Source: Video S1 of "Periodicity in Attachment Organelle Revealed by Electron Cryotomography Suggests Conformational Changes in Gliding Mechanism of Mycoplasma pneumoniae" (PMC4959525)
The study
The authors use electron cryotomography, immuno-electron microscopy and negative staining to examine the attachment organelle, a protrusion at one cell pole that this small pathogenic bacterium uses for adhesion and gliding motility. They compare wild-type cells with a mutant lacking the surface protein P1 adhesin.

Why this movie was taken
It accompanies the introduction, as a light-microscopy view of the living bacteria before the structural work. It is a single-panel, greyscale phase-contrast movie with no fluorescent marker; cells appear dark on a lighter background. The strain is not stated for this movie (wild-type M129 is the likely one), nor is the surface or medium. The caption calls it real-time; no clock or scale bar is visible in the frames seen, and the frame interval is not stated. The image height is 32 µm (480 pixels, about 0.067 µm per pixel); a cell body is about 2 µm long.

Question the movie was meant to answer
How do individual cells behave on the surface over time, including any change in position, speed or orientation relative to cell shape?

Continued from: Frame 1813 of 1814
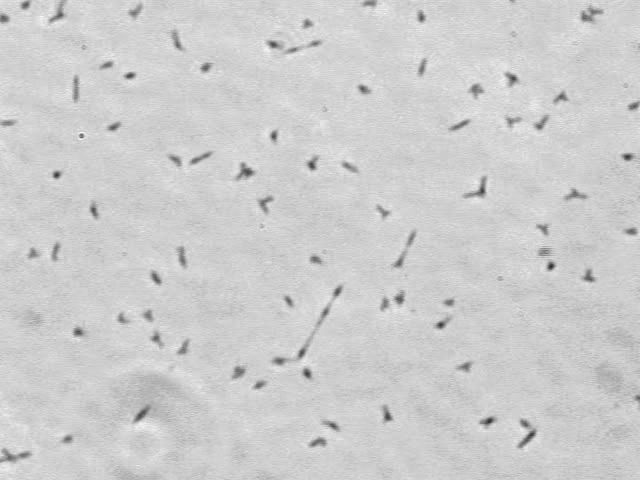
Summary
*M. pneumoniae* glides as independent, surface-attached cells. From other work, P1 complexes in the polar organelle bind sialylated receptors through their P40/P90 subunits (PMC7560827), and binding and release probably pull that pole forward. Neither organelle nor P1 is visible here. The movie shows no clock, so times are frame numbers.

From the start, at least four in five tracked cells glide, at a uniform pace near 0.015 µm per frame, among neighbours that stay fixed. The fixed cells drift together by up to 1.6 µm (peak near frame 750, then back), a stage movement that cannot explain motion in all directions. Many paths are arcs, and some cells run full circles about 2 µm across. Cells also meet, pivot and part, so many branched or compact forms were only contacts.

Several bent or waisted forms straightened, waited, then parted, and their halves glided off in opposite directions (near frames 300, 500 and 1670). Another form was drawn out from both ends into a strand (465–865), then crept to about 5 µm and held until the end. The tethered chain lost its strand at about frame 485. The two-lobed cell and several rods stayed anchored throughout, while a few cells blurred, probably detaching.

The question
Position, speed and heading change independently in each cell. Speed varies little between gliding cells (mostly 0.013–0.017 µm per frame) and falls by roughly 10% by the end. Two aligned neighbours nevertheless covered 1.4 and 0.8 µm in one interval (553–637). Cells also pause or stay fixed.

Axis and travel are closely linked: in slender cells the long axis lies a median of about 15° from the path. Large turns with little net shift come from travel along tight arcs. Turning occurs in both senses, and a cell usually keeps its own: in tracks that turned appreciably in both halves, the sense matched in 100 of 112. Y-shaped cells also glide with arms intact.

Phase contrast cannot identify the organelle-bearing pole, so organelle-first movement is inferred. The frame interval is not stated. If the file does play in real time at 30 frames per second, which is unverified, the pace would be about 0.45 µm/s, close to the 0.47 µm/s reported for strain M129 (PMC8498583).

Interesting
1. Cells circle with individual handedness. Of 209 long tracks, 28 turned through more than a full circle, 13 clockwise and 15 counterclockwise, with radii near 1 µm; one rod above the centre turned about 660° clockwise from frame 1157 to the end. The circling is fairly certain; its cause is not. A bent or off-centre organelle is one guess. Imaging organelle tilt in live cells against turning, with varied receptor density, would test this.

2. Waisted forms hold still while linked and glide as soon as the link fails, so the link may balance two opposing pulls. In other work, cells stop gliding while a second organelle forms, and the old organelle then resumes gliding and delivers the new one to the opposite pole (PMC2759538). Both ideas fit; end-to-end contacts are also possible. Cutting the link early, with a fluorescent organelle protein as marker, would separate them.

3. The stalled strand keeps a third swelling partway along its shaft (frames 1265 and 1813). As it arose from parts lying side by side in a clump, the swelling could be the joint between two cells, a third cell body, or DNA left by a failed division. That it persists is fairly certain; its identity is not. DNA and membrane dyes would show how many cells the strand contains.

